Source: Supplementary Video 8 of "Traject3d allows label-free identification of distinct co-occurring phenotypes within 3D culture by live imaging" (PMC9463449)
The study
The authors grow human PC3 prostate cancer cells and derived lines from single cells on a thin extracellular matrix layer, film them label-free by phase contrast (10x objective, one image per hour), and track each object. Software sorts every object at every time point into lettered states by size, shape and movement, then groups objects with similar sequences of states into numbered trajectories.

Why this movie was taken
It is one of a series animating each trajectory; this one is trajectory 8. Panels, left to right: motif, where letter height is the proportion of objects in each state per 12 h interval; map of states (representative outlines placed by principal components), where lines are transitions between states, circles are staying in a state, and grey level is proportion; phase image of one computer-chosen representative object, its outline coloured by its current state, matching the letter colours; plot of Area, Displacement and DistanceTraveled against frame number. Printed clock, 1 to 96 hrs. No scale bar is visible; the line and treatment of the object shown are not stated.

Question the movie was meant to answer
How do state, size, shape and movement behave over time in this trajectory?

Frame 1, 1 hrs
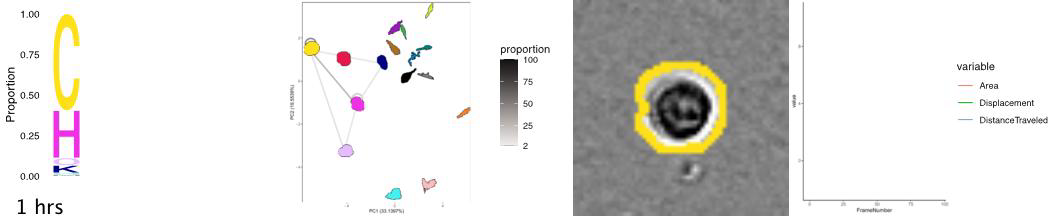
PC3 cells come from a bone metastasis of human prostate cancer, and here they and lines derived from single cells sit on a thin matrix layer. In other work, such cells bind matrix through integrins; actin polymerisation then spreads and elongates them for crawling, whereas cortical actomyosin tension and strong cell-cell adhesion keep cells round and let dividing or merging cells build compact clusters. The experiment asks which of these routes an object follows over 96 hours, by reading its states in sequence.

At 1 hour, the representative object is compact and unspread, classed as state C: a nearly circular, phase-dense body with a bright halo, which means it stands tall on the matrix, with no long protrusion. A paler margin on one side could be a bleb or early attachment. It is probably one cell or a very small cluster; its inner texture does not settle which. Recent plating could explain the rounding, as could mitosis or poor health, and one frame cannot separate them.

Across the trajectory, C makes up nearly 60% of objects and H a little under 30%. The transitions drawn link only rounded, compact states, so few objects, if any, are adopting elongated forms. Size and movement traces have not begun.

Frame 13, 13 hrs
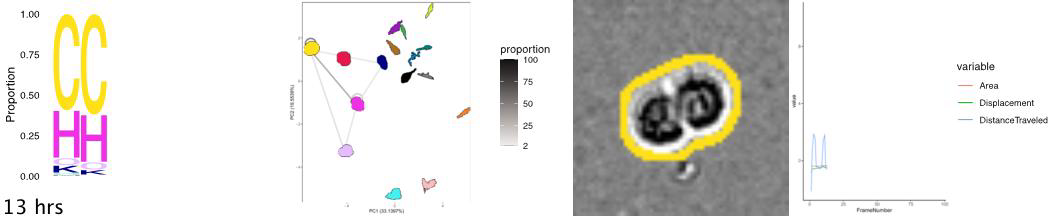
The object resolves into what are probably two cells that stay in contact, tumble around each other and round apart without dispersing. By 3 hours the single dense body has become two similar round ones with a bright cleft between them, which fits a mitotic cell finishing cytokinesis, though two stacked cells turning into view would look alike. At 4 hours the pair lies roughly at right angles to that. The cleft then comes and goes: a bilobed pair shows at 6 and 8 hours, one mass at 9, a clear cleft at 10 and 11, a blurred one at 12 and a tilted pair at 13. Contacts that tighten and loosen would do this, and so would a pair turning end-on. A second division only eight hours after the first would be fast, since one study measured a PC3 doubling time of about 13 hours (PMC3763402). Incomplete cytokinesis with the furrow relaxing is less likely but not excluded.

H marks the pair at 3, 4, 8 and 11 hours, but equally paired shapes at 6, 10 and 13 are C. The outlined footprint enlarges by about 40% from 1 to 13 hours, partly because the cells separate. DistanceTraveled spikes near 3 and 11 hours, but other trajectories spike then too and this object shifts no more than usual against the matrix, so a plate or alignment jump is likelier than crawling. C and H proportions barely change across the trajectory.

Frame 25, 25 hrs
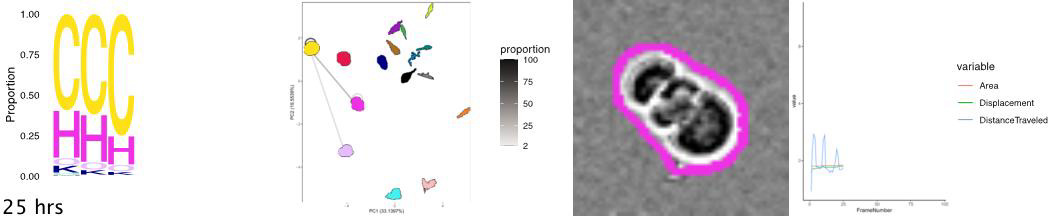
The object keeps its cortex contractile and resists spreading, closing into a sphere and then breaking into lobes again. The pair still split by a cleft at 14 hours becomes one mass by 15 and a smooth round body at 17, with a dense area more than a quarter smaller than at 14. Two cells pulled tightly together, or stacked one above the other, would show this. A small dark patch appears inside the rim at 19 hours, a lobe stands out at 20 and 21 and dwindles through 24, and by 25 the object is a chain of three unequal lobes.

The dwindling lobe may be drawn back in or may turn under the main mass. One cell whose furrow regresses, then blebs strongly or attempts an abnormal, perhaps three-way, division would also fit, although two similar textured halves recurring up to 14 hours favour adherent cells. Without a nuclear marker, neither is settled.

H marks drawn-out outlines at 14, 21 and 25 hours. The footprint is about a quarter larger at 25 than at 13, mostly because the chain has opened. DistanceTraveled makes a smaller spike near 20 that other trajectories share, so it does not report this object's reshaping. Across the trajectory, C rises to roughly three-quarters as H falls, and fewer transitions remain: most objects are settling into compactness, even as this one turns lobed.

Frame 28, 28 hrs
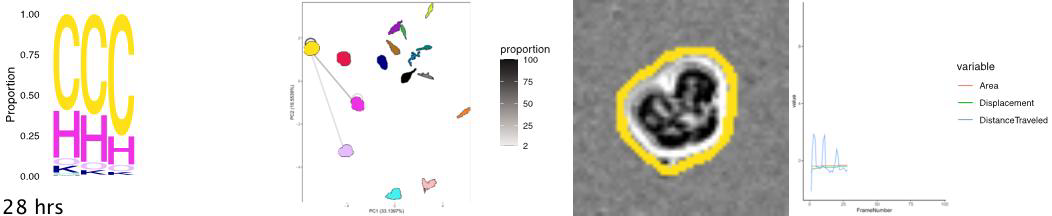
The object pulls its stretched chain of lobes back into a compact ball within an hour, then breaks into lobes again while staying compact. At 26 hours a single rounded mass has replaced the chain, its interior crossed by faint bands. By 27 hours clefts divide it into at least three lobes, and by 28 these are rearranged around a deep notch. Cortical actomyosin tension, perhaps with cell-cell adhesion, probably drives the rounding.

Either a few adherent cells shuffling over one another or one vigorously blebbing cell, perhaps stressed or in a failing division, still fits. Blebs usually turn over in minutes, so hourly images cannot match lobes between frames. No fragments visibly detach, which gives no support to break-up by apoptosis so far.

C persists through the renewed lobing, so lobes alone do not define H, which more probably follows a drawn-out outline. The outlined footprint falls by about a tenth as the chain closes and changes little afterwards, consistent with reshaping in place.

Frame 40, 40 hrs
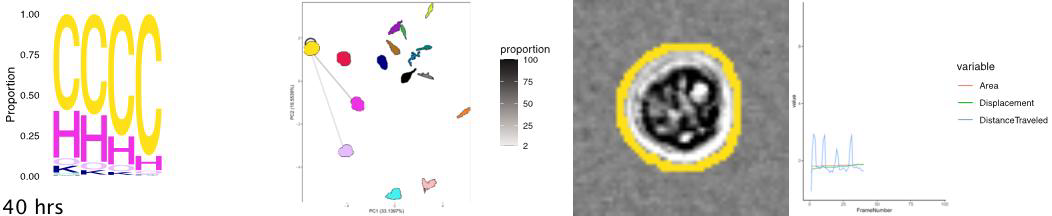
The object keeps reorganising inside a contractile, compact outline and ends the interval as a near-sphere. The deep notch at 28 hours is shallow by 30, but at 31 bright clefts part at least three lobes. One small lobe bulges out at 32, the mass bends around a deep notch at 33, and a bright cleft enters between two similar halves at 34. These close up by 35 to 36, the edge indents again at 38, and a smooth round mass forms by 40. Persistent internal bands and patches make a small cluster of adherent cells likelier than one blebbing cell, with adhesion and cortical tension repeatedly smoothing its surface. A small phase-bright inclusion at 39 and a larger, rounder one at 40 could be a vacuole, a fluid-filled gap or an overlying rounded cell.

The object is C throughout. Its footprint grows by roughly a tenth over the interval and is almost twice that at 1 hour, so it is enlarging, probably by growth and division, although unstacking could add. The DistanceTraveled spike near 31 hours appears in other trajectories as well and is not this object's movement. Across the trajectory, C exceeds 80% as H shrinks to about 10%, so compactness is becoming more uniform.

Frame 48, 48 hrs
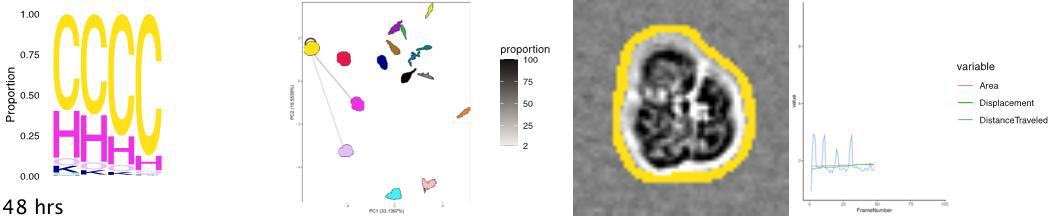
The object is most likely a small cluster whose cells keep sliding around one another while adhesion and cortical tension hold them together. Its shape changes every hour or so: a lobe is set off by a band at 41 hours, notches open at 43, the mass tapers at 44, a cap and clefts appear at 45, it broadens at 46 and rounds up again by 47 with a crescent-shaped edge. By 48 hours bright clefts meet near the centre between at least three lobes, each with its own textured interior, which favours several cells over one blebbing cell, though without nuclei the count stays open.

The inclusion at 40 hours narrows by 41 and cannot be traced by 43. A transient gap between cells fits, but a vacuole carried out of view would look the same.

The footprint creeps up to 47 hours and then widens by about a quarter in one hour. Unstacking of cells as the clefts open probably explains much of that jump, with growth added to it. The object shifts little against the matrix while it reshapes. C persists, and C now dominates the whole trajectory.

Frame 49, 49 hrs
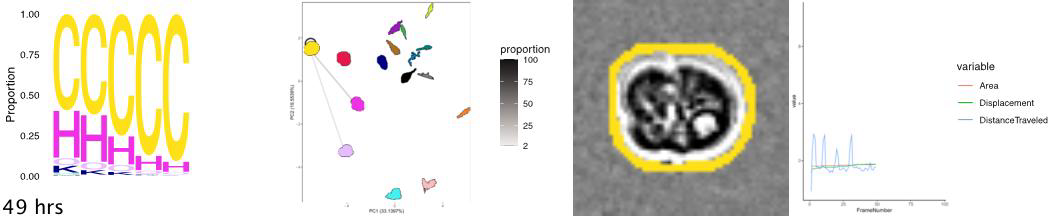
The cluster pulls its lobes back together within an hour, probably because cortical tension and cell-cell adhesion close the gaps faster than its cells can separate. The protruding lobe seen at 48 hours is drawn into a broader, flatter-sided mass, and the bright central clefts shrink to short streaks between two halves that are still indented at opposite edges. The footprint contracts by about a tenth but stays more than a tenth larger than at 47 hours. Restacking therefore reverses only part of the jump; the rest could be growth or a flatter arrangement.

A large, phase-bright round inclusion with a dark rim now sits inside one half, where only textured material lay an hour earlier. Its sharp rim makes a swollen vacuole or an enclosed or overlying rounded cell plausible, as it does for the similar body at 40 hours, alongside a gap between cells. A turning cluster could also have brought it into view.

The object stays in C. In the newly opened 12 h interval C is near 90%, with H reduced further.

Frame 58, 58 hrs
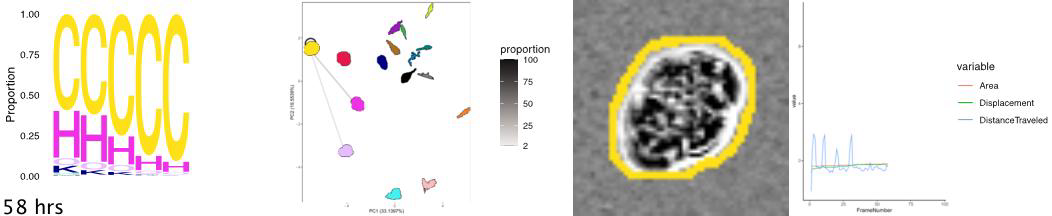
The cluster keeps turning over its internal arrangement, then closes into a more tightly packed mass. The phase-bright inclusion seen at 49 hours, or similar ones, shows in every image from 50 to 53 hours, changing place within the cluster; a smaller bright patch near the edge remains at 54, and none is recognisable at 55. Cells shuffling or rotating together probably carry it. A fluid-filled vacuole or gap that collapses would fit, as would a rounded cell that is reabsorbed or slips out of focus. At least four hours is long for ordinary mitotic rounding.

A side lobe pinched off at 52 hours is drawn back in by 53, but lobes are set off again at 54 and 55, and a branching bright cleft parts one from the mass at 56. By 57 the clefts have closed and a finely mottled interior fills a smoother outline, probably many small cells or contact zones, though surface blebbing could look similar.

By 58 hours the outline is oval, as drawn out as some classed H early on, yet still C, so elongation alone does not define H. The footprint stays within a few percent of 18,000 image pixels' worth of area from 52 hours on, so enlargement pauses while the cluster remodels.

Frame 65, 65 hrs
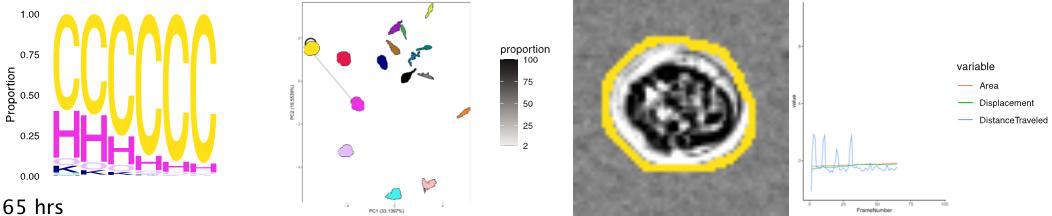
The cluster compacts, its cells probably pulled together by adhesion and cortical tension into a taller mass. From 58 to 60 hours it goes from oval to notched and tapered to blunt-sided while keeping its finely mottled interior. By 61 the dense body has drawn in behind a broader bright halo, and at 64 it covers about a quarter less area than at 60, recovering slightly by 65. The outline around it falls by about a tenth over the same hours. A thicker mass would widen the halo, but focus drift could too. Cell loss or shrinkage is also possible, although no fragments visibly separate.

The surface is not wholly closed: a paler bulge stands at one end at 62 hours and is gone by 63, when a dark corner and a notch show instead, and a shallow notch remains at 65. A dark rim otherwise encloses shifting bright patches, so internal rearrangement probably continues beneath a more coherent surface.

Across the trajectory, the link to a third, lobed state drops out, leaving only the faint C–H exchange, with C above 90%.

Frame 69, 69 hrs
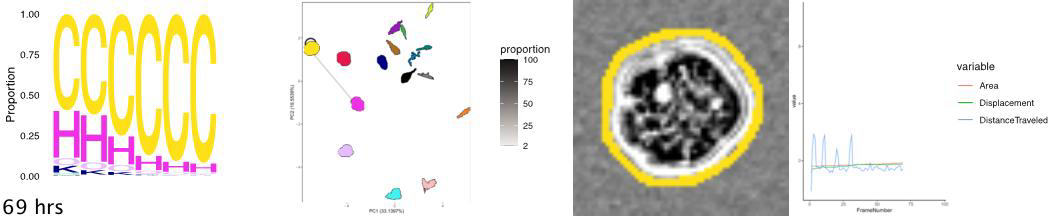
The cluster expands again, and its cells stay bound while they probably rearrange. The compaction of the previous hours reverses: from 65 to 69 hours the outline encloses about a fifth more area and the dense body about a quarter more. Growth, or cells unstacking into a flatter mass, would do this. Along the way the cluster rounds by 66 hours, pushes out a broad shoulder at 67 and is drawn back to a nearly smooth circle at 68, most likely by cortical tension and cell-cell adhesion. By 69 the dense body is broader again and notched on one side, so the earlier tightening was not a lasting step.

The interior changes almost completely between hourly images. A bright cleft runs inward from the edge at 68 and has lost its sharp form by 69, which fits a transient gap between cells. A compact, phase-bright inclusion is prominent at 68 and rounder at 69, near the same place; it could be a vacuole, a fluid-filled gap or a rounded cell. No fragment visibly detaches.

C persists, and the object stays close to its original place on the matrix, without crawling or spreading arms.

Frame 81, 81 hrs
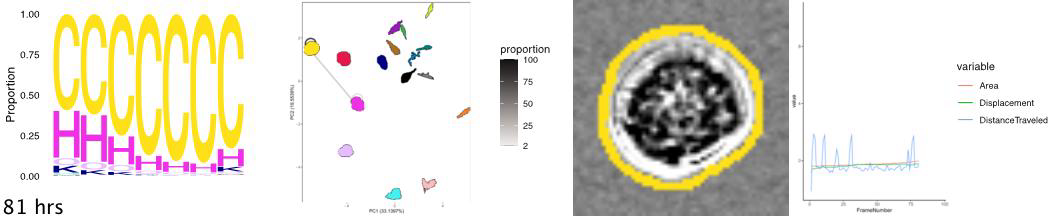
The cluster opens along internal contacts and then closes them again, probably because adhesion and cortical tension outlast each loosening. Bright patches persist near the former inclusion at 70 hours, but by 71 the cluster has broadened into an oval and none is recognisable. At 73, bright clefts cut between lobes and a deep notch opens at one shoulder; by 74 the notch has closed, and at 75 the mass is smooth and round. The paler centre inside a dark rim from 75 to 77 could be a thicker core, a fluid-filled space or a focus effect; by 79 fine mottling fills a broader body, so a stable lumen is unlikely. The dense body draws in again by 81, with no visible shedding. The footprint peaks at 79 hours, about an eighth above that at 69, and gives back part of the gain by 81.

DistanceTraveled spikes near 73 and 76 to 77 hours. The larger, later one appears in other trajectories at the same time, so it does not mean that this cluster migrates.

This object stays C, yet across the trajectory H rises to roughly 10% after 73 hours, C falls to a little over 80%, and a loop of objects staying in H returns. The trend to ever more uniform compactness has reversed.

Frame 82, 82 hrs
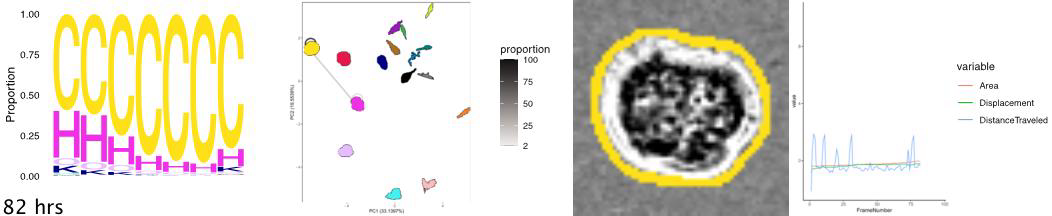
The cluster loosens again within an hour, its tight rounding at 81 hours giving way to a broader, blunt-sided mass with a low lobe bulging from one edge. The lobe is paler and less dense than the rest of the body, with a shallow indentation beside it. It is probably a cell or group of cells pushed outward as contacts rearrange, though a large bleb or the start of local spreading on the matrix would look similar. The faint dark streaks in the halo along that side at 81 hours may have been its first sign, but halo effects could also make them.

The interior stays finely mottled but its patches do not match from one hour to the next, so individual cells cannot be followed. No fragment detaches and no long protrusion forms. The object remains in C. The dense body covers about an eighth more area than an hour earlier, too fast for growth alone, so cells have probably loosened or flattened within the cluster.

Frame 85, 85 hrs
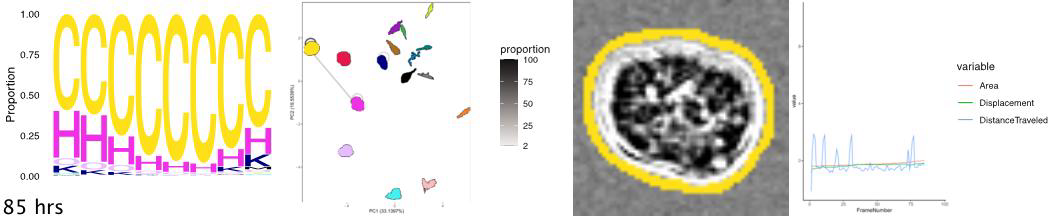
The cluster takes the lobe it pushed out at 82 hours back into its mass by 83, so a transient bulge, from shifting cells or a large bleb, now fits better than the start of local spreading. The dense body is markedly broader, about a fifth larger in area at 83 than at 82, and keeps that size through 85 while its outline changes from blunt and tapered to a skewed oval with one flattened side, then to a rounder form. So sudden a gain fits cells unstacking or flattening better than growth, which could add to it.

A phase-bright, irregular patch stays near the centre from 83, branches at 84 and becomes an oblique streak at 85. It is probably a gap between cells that changes shape as they shift, though a focus effect or different patches each hour would look similar. No fragment detaches.

This object remains in C. Across the trajectory, the newly opened interval has C near 70%, with H and K higher, and a faint K-to-K loop appears. A minority is therefore leaving C, and some objects remain in K.

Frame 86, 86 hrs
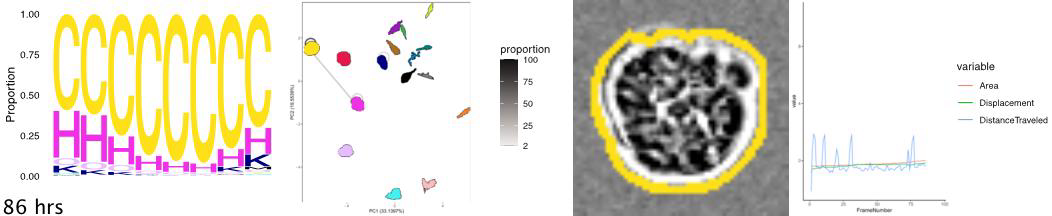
The cluster loosens at its edge again, probably as one cell or a small group rounds up and bulges from the surface while its other contacts hold. A small lobe with a dark, curved rim now sits at one shoulder, set off from the main mass by a bright cleft and a notch, where the margin was smooth an hour earlier. A large bleb would look similar, and a dividing cell rounding up at the surface is possible, but one hourly image cannot separate these. The lobe still lies within the shared outline, so it has not been shed.

The central bright patch persists but is branched again, with arms running between dark, cell-sized patches. This supports a gap between shifting cells over a fixed vacuole. On the opposite side, a faint arc within a broader halo could be a thin margin beginning to flatten, or only a phase fringe.

The object stays in C and its footprint changes by only about 5%, so the change is local reshaping.

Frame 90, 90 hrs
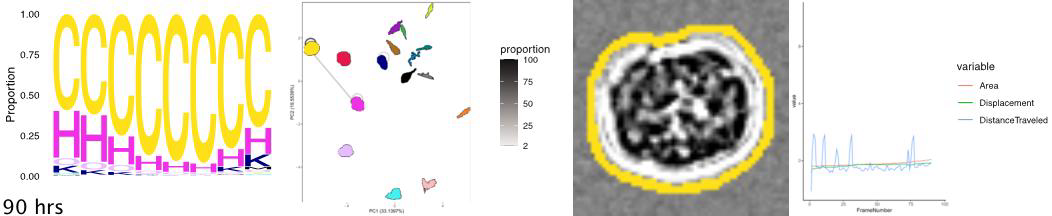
The cluster draws its bulging lobe back within an hour and rounds up, then loosens again, so contact between its cells still outlasts each local opening. The shoulder lobe seen at 86 hours is gone by 87 with nothing visible outside the outline, which fits a cell reintegrating, a large bleb retracting, or the cluster turning. The dense body is compact and nearly round by 89, but broadens by 90 with a shallow notch in its upper edge, probably where surface cells part.

A bright inclusion with a dark rim appears at 89 near the former lobe and is not recognisable at 90; a brief gap, a vacuole or a rounded cell passing through focus would all fit. Bright central patches recur but change form hourly, as expected of shifting gaps between cells.

Faint arcs now run through the halo around much of the cluster, so the arc at 86 hours was more likely a phase fringe than a flattening margin. C persists. The footprint is about 7% larger at 90 than at 86 hours, a modest gain that growth or loosening could give.

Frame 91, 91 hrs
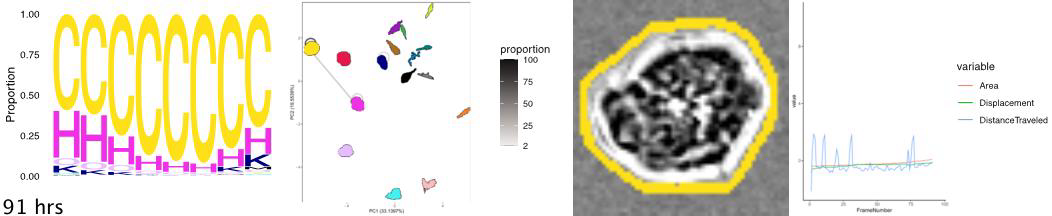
The cluster shifts its loose point instead of opening further: the shallow notch in its upper edge at 90 hours has closed under a smooth, continuous dark rim, while a low lobe now protrudes from one flank, set off from that dome by a short bright cleft. Neighbouring surface cells probably tightened their contacts in one place as others parted, with cortical tension rounding the closed stretch. Rotation of the whole cluster could carry the same notch to a new position, and a large bleb could mimic the lobe.

The central bright gap persists for another hour but is redrawn, with two adjoining patches and one long arm running toward the matted lower half. Its recurrence near the centre suggests loosely packed contacts there, although thickness or focus effects could contribute, and its changing form still argues against a fixed vacuole or lumen.

Nothing detaches. The object stays in C and does not shift against the matrix; its footprint is about 6% larger, probably because the lobe extends it, so this is again mainly reshaping in place.

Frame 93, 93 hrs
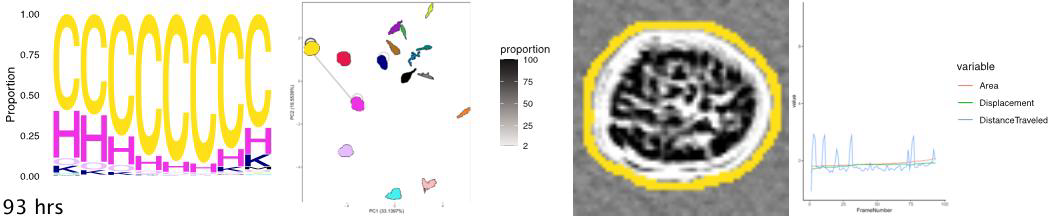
The cluster pulls itself round again after a brief opening along one side, as cortical tension and cell-cell adhesion probably close contacts that had loosened. The flank lobe seen at 91 hours has merged into a tilted, domed mass by 92. A long bright cleft then runs from near the centre to the lower edge, setting off a dark crescent that is probably one or more surface cells peeling or sliding along the side. By 93 the crescent is no longer distinct and the body is a smoother, broad oval, with nothing visibly shed.

The central bright patch recurs in all three images, but at 93 it joins branching bands between dark, cell-sized patches. This fits connected gaps among shifting cells, although thickness and focus could exaggerate them.

DistanceTraveled makes a small spike near 92 hours, but this cluster hardly shifts against the matrix between 91 and 92, and another trajectory has a spike at the same hour. The spike therefore does not report its tilt or re-rounding. C persists, and there is no sign of migration.

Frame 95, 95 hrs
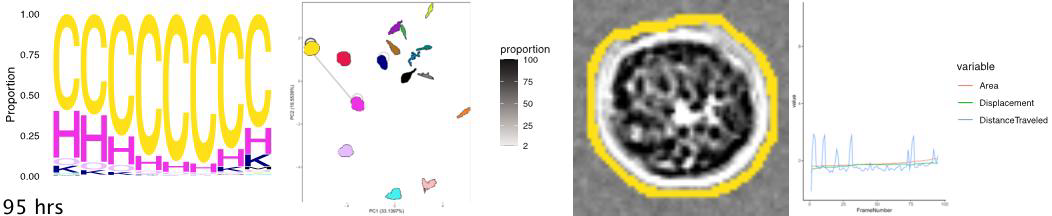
The cluster closes into a nearly circular, smooth-edged body by 95 hours, probably because cortical tension and cell-cell adhesion again draw its surface cells together. The broad oval of 93 hours first becomes domed at 94, with a bright cleft between upper and lower halves and a small break in the lower rim. By 95 that cleft is no longer distinct and a continuous dark rim encloses finer mottling, as expected if surface contacts tighten while cells inside keep shifting. Rotation or a focus change could also alter the texture.

A branched bright patch remains, now off-centre, which still fits a changing gap between cells. Where the halo fades at one shoulder, the tracked outline bulges; a thin margin or nearby debris could cause this, but no lobe or shed cell is clear.

C persists. The rounding is not a contraction: the dense body covers about 15% more area than at 93 hours, and the outline now encloses almost four times the area it did at 1 hour. Growth of the cluster probably accounts for most of that long-term gain, with flattening possible. The plotted Area rises only faintly because its scale compresses the change and it probably averages many objects.

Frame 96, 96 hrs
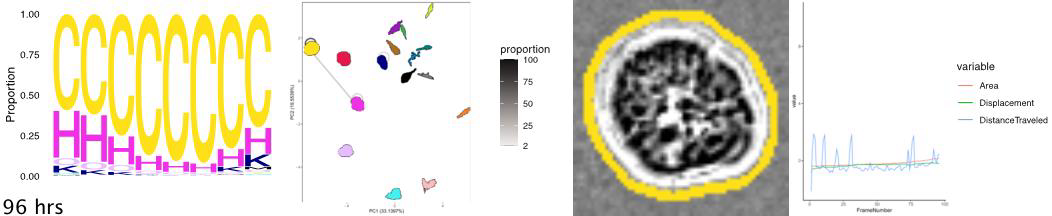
The cluster loosens again in the final hour, its surface cells probably parting at one shoulder while the rest of the mass stays bound. A notch now indents the smooth margin seen at 95 hours, and the dark rim beyond it is broken into short arcs around a low flank lobe, as expected if separate cells or small groups bulge there. Blebs or rotation of the cluster could look similar. The central bright patch is redrawn with branches running toward that flank, and a bright streak lies just inside the lower rim; both probably mark gaps between shifting cells, although thickness and focus may exaggerate them.

Nothing detaches, so the closure at 95 hours was another brief phase, not an end state. The object finishes in C, with an outline enclosing about four times its starting area and a dense body about six times larger. It has enlarged and remodelled for four days without spreading arms or leaving its place on the matrix, probably because it grows while cohesion and cortical tension outweigh matrix attachment. A late minority of this trajectory occupies H or K.

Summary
A PC3-derived object probably grows into a rounded, cohesive cluster, with cell-cell adhesion and cortical tension outweighing attachment to the matrix. It starts at 1 hour as one compact body, becomes two by 3 hours, which fits division, and repeatedly packs together and lobes through 28 hours. At 31 and 48 hours clefts separate at least three lobes. From about 57 hours many finer patches fill a broadly round body, and loosening at the edge then alternates with re-rounding, nearly circular at 95 and notched again at 96. No fragment visibly detaches and no long protrusion appears.

The cluster enlarges greatly. Its outline, which includes the halo, encloses about four times the starting area by 96 hours, and the dense body inside it about six times, with the image scale unchanged. Enlargement pauses from about 48 to 65 hours, when the dense body even contracts for a time, and then resumes. If the mass stayed roughly spherical, the dense body's volume would double about every 24 hours. That is compatible with proliferation, since cultured PC3 have been measured doubling in about 13 hours (PMC3763402); flattening, swelling or recruitment of cells could contribute.

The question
Largely answered for state, size and shape; less so for movement. Trajectory 8 is dominated by compact state C: nearly 60% at first, near 90% from 49 to 72 hours, then about 83% and finally about 70% as H (about 10%, then 16%) and K rise. Transitions narrow to a C–H link, with loops of staying in H and K late. The representative is H at 3, 4, 8, 11, 14, 21 and 25 hours and C at every other hour. Its shape stays compact while its size grows. It never strays more than about a third of its starting diameter from its first place on the matrix, so it does not migrate. The DistanceTraveled spikes should not be read as its behaviour: the main ones recur at the same hours in other trajectories and do not match this object's own shifts, so a whole-plate disturbance or alignment jump is likelier. The smooth Area and Displacement curves probably average many objects on a scale that hides this object's growth.

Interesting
First, one or two cells may found a growing cluster that stays together. Enlargement is measured; clonal growth is only moderately certain. A nuclear reporter with confocal stacks would count divisions and separate growth from flattening or recruitment; blocking proliferation should stop it.

Second, the cluster repeatedly opens and reseals as phase-bright inclusions come and go (39–41, 49–53, 68–69, 89 hours). This could mean fluid-like rearrangement, whole-cluster rotation or short-lived gaps. Remodelling is clear, its mechanism uncertain. In other work, parental PC3 lack α-catenin and elongate into migrating clusters in Matrigel, whereas restoring it keeps them round and immobile (PMC3554680), so junction strength is one candidate for this object's roundness, though its line is not stated. Membrane and nuclear labels imaged every few minutes would distinguish rearrangement from blebbing or vacuoles; perturbing cadherins, α-catenin or myosin would test cohesion and tension.

Third, H and K return late across the trajectory although this object stays C. Larger clusters may begin to spread or lose cohesion, or growth alone may push them across a classification boundary; this object's fourfold larger outline remaining C argues against size alone. The shift is visible; its cause is a guess. Examining the individual H and K objects, matching them to C clusters by size, and filming beyond 96 hours would test this.

